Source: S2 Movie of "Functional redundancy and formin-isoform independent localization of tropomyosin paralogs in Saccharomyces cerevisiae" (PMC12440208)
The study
The authors build fluorescent versions of the two budding yeast (Saccharomyces cerevisiae) tropomyosins, Tpm1 and Tpm2, proteins that bind along actin filaments, and use them to study where each goes and what it does in living cells.

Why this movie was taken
It is part of the basic description of the tagged proteins. Cells, apparently wild type (as in the matching figure), express mNeonGreen-AS-Tpm2 from a single integrated copy: mNeonGreen, a 40-amino-acid linker, an Ala-Ser dipeptide added to compensate for missing N-terminal acetylation, then Tpm2. The printed label calls it "mNeonGreen-amTpm2". A companion movie shows Tpm1. Three panels show cells with small, medium and large buds, apparently in that order from left to right. The mNeonGreen signal is displayed in inverted grey, so darker means more signal. Imaged live by spinning disk confocal, as deconvolved z-stacks; how the stacks are projected is not stated. The printed clock runs from 0 to 14 min over 15 frames, about 1 min apart. Scale bar 3 µm.

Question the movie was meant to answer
Where is tagged Tpm2 in mother and bud at different bud sizes, and how does its distribution change over time?

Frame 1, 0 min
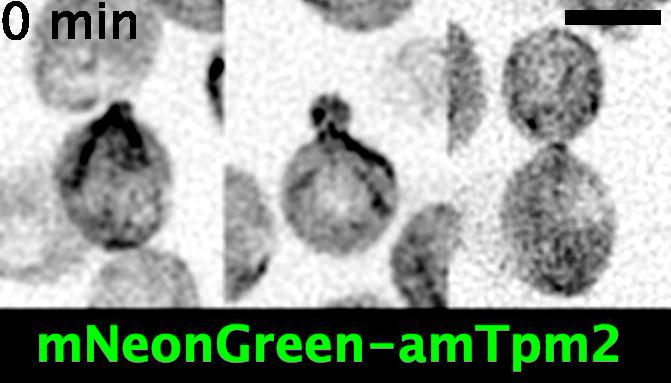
Budding yeast grow by sending secretory vesicles and organelles into the bud along actin cables, bundles of filaments that the myosin-V motor Myo2 walks on. From other work, the formins Bni1 (bud cortex) and Bnr1 (bud neck) assemble these filaments, and tropomyosin dimers join end to end along them, stabilising them. A similar 40-residue-linker tag showed Tpm2 at the bud site, in the actomyosin ring and weakly in cables; tropomyosin also appeared in patches, many of them when fimbrin was missing (PMC9592052). So long strands here should be cables, but a round spot could be a cable end or a patch. The movie asks how this minor isoform is shared between mother and bud as the bud grows.

The smallest-budded cell is strongly polarised: two thick Tpm2-coated bundles run from the mother cortex and converge on the emerging bud. A Tpm2 patch also sits at the opposite pole, perhaps a remnant of an earlier division site, though one frame cannot show this. In the middle cell, Tpm2 is concentrated in foci in the bud, and a prominent cable leaves the neck along one side of the mother. The large-budded cell has no comparable cables; its Tpm2 is mostly diffuse or grainy, with small cortical spots in the bud and a little signal at the neck. That would fit cables having been dismantled or reorganised before cytokinesis, but no clear ring is visible yet.

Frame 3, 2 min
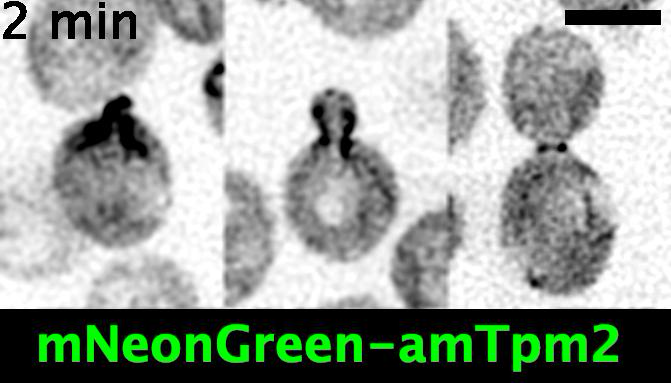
Tpm2-coated cables are being rebuilt faster than the one-minute sampling can follow, while their focus on the bud persists. In the smallest-budded cell, the long bundle along one flank gives way to several shorter strands, then to two thick arms near the neck, with dense Tpm2 filling a more prominent bud. In the medium-budded cell, the long mother cable lies along the cortex at 1 min and is largely gone by 2 min, leaving Tpm2 in short neck stubs that continue along both sides of the bud. In other studies, formins rapidly extend cables from bud and neck while cofilin and Aip1 disassemble older filaments; that probably operates here, though cables leaving the imaged depth could contribute.

The large-budded cell now shows discrete Tpm2 spots across the neck, resolving to a pair, as expected for an actomyosin ring seen edge-on. Constriction cannot yet be judged. The small cell's opposite-pole patch has vanished, weakening my suggestion of a lasting division remnant.

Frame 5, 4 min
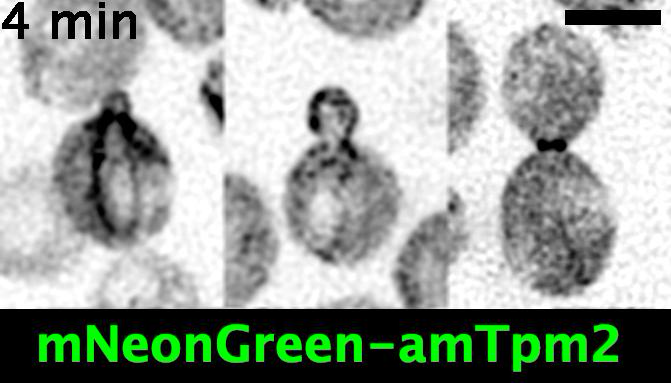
The smallest-budded cell re-extends its cable network through the mother. At 3 min, thin Tpm2-coated strands descend from the neck arms, and a short, apparently separate bundle lies deep in the mother. By 4 min one thick cable spans from the neck to near the far pole, with a fainter one beside a pale oval, probably the vacuole. Published cables start out at about 0.36 µm/s and slow as they near the rear of the cell (PMC8233038), which would still cross this mother of about 4 µm well within a minute, so regrowth from the neck is plausible. The separate bundle could instead be a severed piece, or part of a cable only partly in the imaged depth. Tpm2 now thins inside this bud while staying dense at the neck, where Bnr1 probably nucleates.

In the medium-budded cell, beaded cables line both mother flanks at 3 min and break into puncta near the neck by 4 min; cortical bud Tpm2 persists.

In the large-budded cell, the neck pair thickens into a continuous bar while its width stays at about 0.9 µm, so Tpm2 accumulates in the ring before obvious constriction. The sister isoform Tpm1 likewise arrives as fast constriction is about to begin (PMC7773586).

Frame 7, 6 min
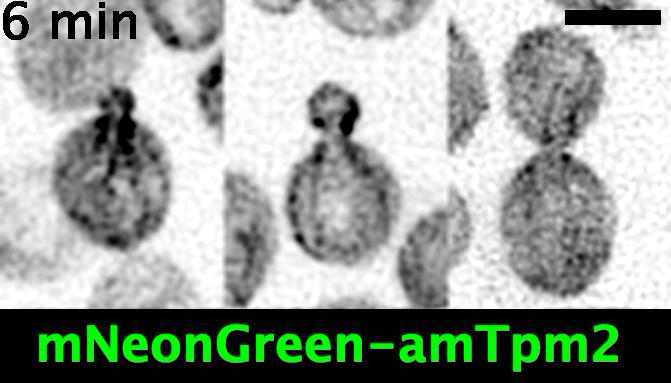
The large-budded cell loses its Tpm2 bar from the neck within two minutes, probably because the actomyosin ring constricts and sheds tropomyosin. The bar, about 0.9 µm wide at 4 min, narrows to about 0.7 µm at 5 min and is gone by 6 min. Narrowing before loss fits Myo1- and actin-dependent constriction better than simple dissociation, and the pace is near the published fast phase of Myo1 ring constriction, about 0.18 µm/min (PMC7773586). At that pace the ring would not yet be fully closed at 6 min, so Tpm2 may leave before closure is complete; no membrane or Myo1 marker shows closure itself. Faint Tpm2 spots flank the neck from 5 min, perhaps the start of actin repolarising toward the septum.

The smallest-budded cell loses its long cable by 5 min, while Tpm2 thickens at the neck and floods one side of the bud. By 6 min two stout arms and a thin strand reach into the mother. Puncta now line the mother cortex, and the far-pole patch has returned, so it is probably a recurring cable end or cluster, not a division remnant.

In the medium-budded cell, paired patches along the bud's sides become one-sided, while thin cables again line the mother.

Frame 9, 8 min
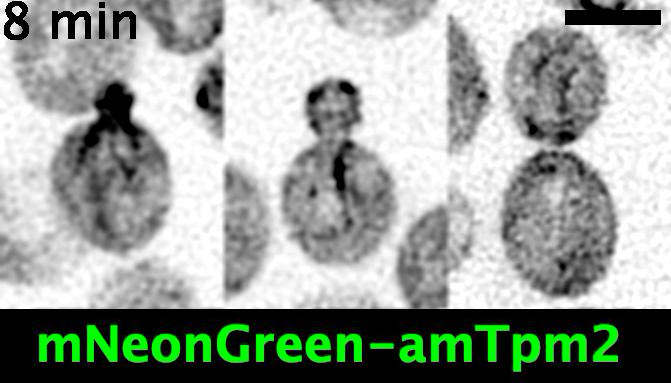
After losing its ring signal, the large-budded pair repolarises actin toward the division site, strengthening my suggestion at 6 min. Tpm2 gathers on the daughter side of the neck by 7 min. By 8 min it forms cortical patches there, with a cable-like strand reaching into the daughter and a weaker cap in the mother. A pale gap begins to open between the two cytoplasms at 8 min, consistent with a septum forming between them. Published work has Bnr1 leaving the neck and Bni1 arriving around cytokinesis (PMC7773586), so Bni1 probably builds these cables to deliver septum and cell-separation cargo. The stronger daughter signal could be real asymmetry or depth.

In the medium-budded cell, the mother's flank cables fade by 7 min, then one new cable runs about 2.5 µm inward from the neck, thick near it and thin beyond. Bud Tpm2 shifts from lateral patches toward the tip, perhaps following Bni1.

The smallest-budded cell concentrates Tpm2 just inside the mother's neck at 7 min, with a short isolated rod deep in the mother, then throughout the bud at 8 min, keeping two mother arms.

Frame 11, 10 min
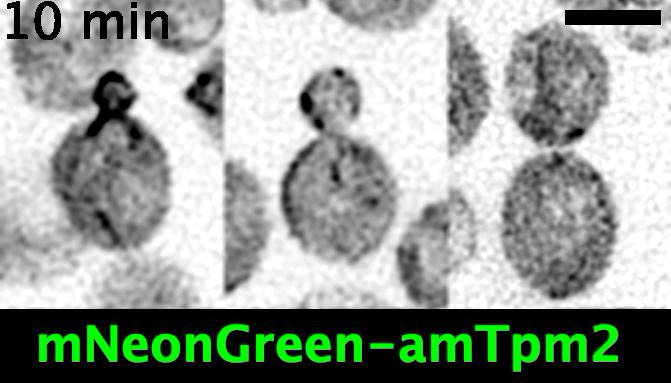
The medium-budded mother replaces its single cable with a fan of them, then loses most of that fan within a minute. At 9 min, Tpm2-coated cables run from the neck down both flanks, with a short one between, and the beaded cable on one flank is continuous through the neck into the bud. By 10 min a thin cortical cable, a short rod and puncta remain. This fits repeated assembly at the neck and rapid disassembly, though cables may also leave the imaged depth. Bud Tpm2 spreads around the cortex, then gathers on one side, so my suggested shift to the tip was probably just patch wandering.

The smallest-budded mother also fans out several cables at 9 min, with an isolated rod deep in the cell. By 10 min one stout arm dominates, an isolated bundle of about 1 µm lies nearer the far pole, and bud Tpm2 outlines the cortex around a paler interior. Its bud meanwhile keeps growing: the tip now lies about 1 µm farther from the mother's far pole than at 0 min.

In the divided pair, the gap between the cytoplasms deepens. Tpm2 stays clustered beside the division site in the daughter, with strands running inward at 9 min, while the mother's cap fades. This makes real asymmetry more likely, without excluding depth.

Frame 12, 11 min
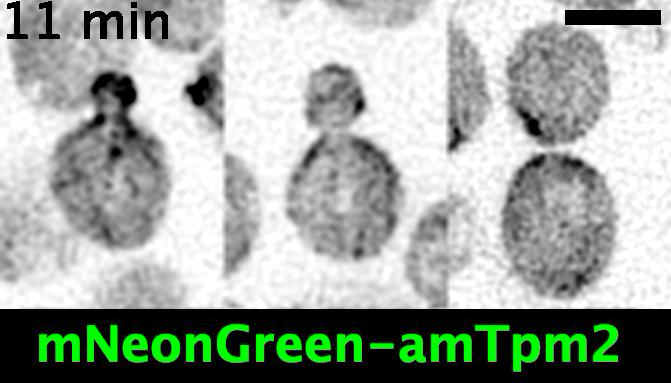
The medium-budded mother switches its dominant cable from one flank to the other. The long Tpm2-coated cable along one side shortens to a stub of about 1 µm beside the neck, the inner rod disappears, and a beaded band now follows the opposite cortex for about 2-3 µm from the neck. Probably the neck keeps nucleating while individual cables turn over. All the cells dim by a tenth or more at this step, including the neighbours, so focus or imaging probably changed and faint losses should not be read as disassembly; the band that strengthens on the opposite flank is the safer evidence. The bud's strong one-sided patch vanishes, leaving one on the opposite side, again without a fixed tip focus.

The smallest-budded cell packs Tpm2 densely into its bud and thins it at the neck. Two weaker arms and a short row of puncta replace the stout arm, and the isolated far-pole bundle is mostly gone, so it was probably short-lived.

In the divided pair, the daughter's Tpm2 condenses into a patch to one side of the division site. The mother's cap facing the daughter returns, so its earlier fading was fluctuation, and the asymmetry is one of degree.

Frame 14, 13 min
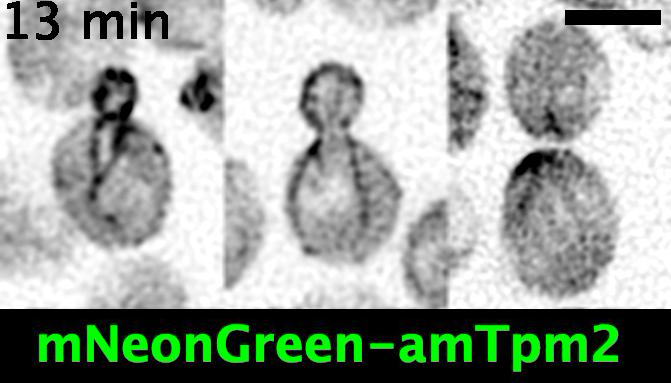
The divided pair reverses its Tpm2 bias, so the daughter-heavy asymmetry I favoured earlier was temporary. By 12 min the mother has a Tpm2 cap and strands curving around a pale oval, probably the vacuole. By 13 min these give way to a dense patch to one side of the division-facing cortex, while the daughter's patch weakens and moves nearer the division site. The mother may still be supplying septum cargo or starting to polarise toward an adjacent bud site; no bud is visible.

The medium-budded mother extends one long cable from the neck at 12 min, then has two at 13 min: a cortical one with a thick base and an inner one about 2.5 µm long. Repeated origin at the neck supports local nucleation, probably by Bnr1. Bud Tpm2 flares into a strong lateral patch, then redistributes around the cortex.

In the smallest-budded cell, a thick bundle curves around the bud and continues through the neck at 12 min. A minute later, two mother cables converge about 2 µm below the neck, while bud Tpm2 breaks into cortical foci.

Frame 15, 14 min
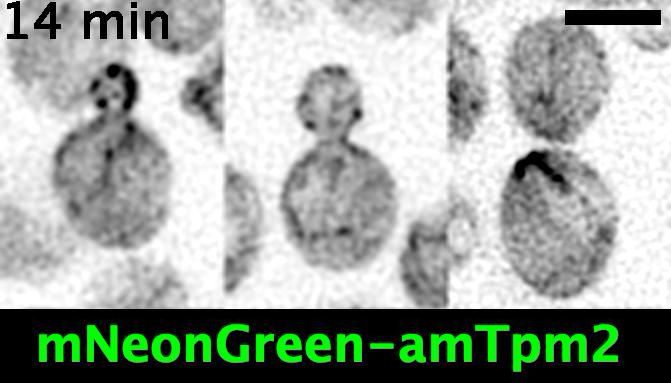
The mother of the divided pair now assembles a thick, sharply defined Tpm2 bundle, while its daughter loses nearly all focused Tpm2. The mother's cortical patch becomes a bent structure a little over 2 µm long, running from beside the division site into the cytoplasm. It may be early polarisation for an adjacent bud, since mothers are known to re-enter the cycle before their smaller daughters, but no new bud is visible. Septum delivery remains as likely: tagged Tpm1 lingers at the division site for several minutes after ring constriction (PMC7773586), and the daughter's own patch also sat to one side of the site at 11 min without forming a bud.

The medium-budded mother loses its inner cable and the thick base of the cortical one. A fainter cortical strand now leads to a beaded row crossing deep in the cell, possibly one cable bending around the vacuole. A depth shift may contribute, since the pale vacuolar area also fades. Its bud Tpm2 breaks into sparse cortical foci.

The smallest-budded mother keeps only a short inner strand and neck puncta, while its bud retains dense foci and a one-sided band. Thus bud enrichment outlasts individual mother cables.

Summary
Budding yeast direct secretion along formin-built actin cables, which Tpm2 coats. Over 14 min, the smallest-budded and medium-budded cells keep actin polarised toward growing buds, each lengthening by roughly 1 µm, while continually replacing the cables. Mother cables extend, fan out and disappear within one or two frames. In the smallest-budded cell a long cable nearly reaches the far pole at 4 min and is lost by 5 min. The medium-budded mother builds a new neck-linked cable by 8 min, then moves the dominant one to the opposite flank by 11 min. Repeated emergence at the neck fits local nucleation, probably by Bnr1, although sampling is too coarse to show growth direction. Depth changes may contribute, and all the cells dim between 10 and 11 min.

The large-budded cell starts without strong cables. Tpm2 spots pair up across the neck by 1-2 min and fill into a bar about 0.9 µm wide by 4 min, which narrows to about 0.7 µm at 5 min and is gone by 6 min, as expected of a constricting ring, though closure itself is unmarked. A gap then opens between the cytoplasms from 8 min. Tpm2 gathers beside the division site, mainly in the daughter at 7-11 min and in the mother by 12-14 min.

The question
The movie answers this partly. In the smallest-budded cell, Tpm2 marks mother cables converging on the neck (0, 4 min) and later dense bud foci and a one-sided band (11, 14 min); its bud averages about 1.2-1.5 times the mother's signal at first and 1.5-1.8 times from 8 min. The medium bud carries wandering cortical patches without a fixed tip focus, and its enrichment falls from about 1.5 times at 0-3 min to near parity by 9-14 min, while its mother shows changing cables (0, 8, 11, 14 min). In the large-budded cell, Tpm2 is diffuse or grainy at 0 min, forms the neck bar at 4 min, and reappears on both sides of the division site by 8 min. The sequence of locations is clear. With one cell per stage, clipped signal, uncertain projection and one-minute sampling, these ratios are only rough and the movie cannot establish typical values or turnover rates.

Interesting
First, Tpm2 forms round cortical foci in buds, especially the smallest at 14 min. They could be cable ends, short formin-built bundles or Tpm2 at endocytic patches; a similar tag has shown tropomyosin patches in budding yeast, many of them when fimbrin is absent (PMC9592052). I am confident of the foci but not of their identity. Imaging with Abp1 and Bni1 markers, with and without CK-666 to inhibit Arp2/3, would separate these.

Second, the divided mother builds a thick Tpm2 bundle beside the division site at 14 min while the daughter loses its focus. This may be early polarisation for an adjacent bud or continuing septum delivery. Confidence in the bundle is high, but in its meaning low, from one pair. Longer imaging with a Cdc42-GTP reporter and septin and septum markers would test it.

Third, the smallest-budded mother shows apparently isolated bundles (3, 7, 9, 10 min) and a recurring far-pole patch (0, 6 min). These could be severed fragments, cable ends or neck-independent assembly. Confidence is low because links may lie outside the imaged depth. Second-scale volumetric imaging, in wild type and in bnr1Δ or cofilin mutants, would show whether bundles detach or arise there.

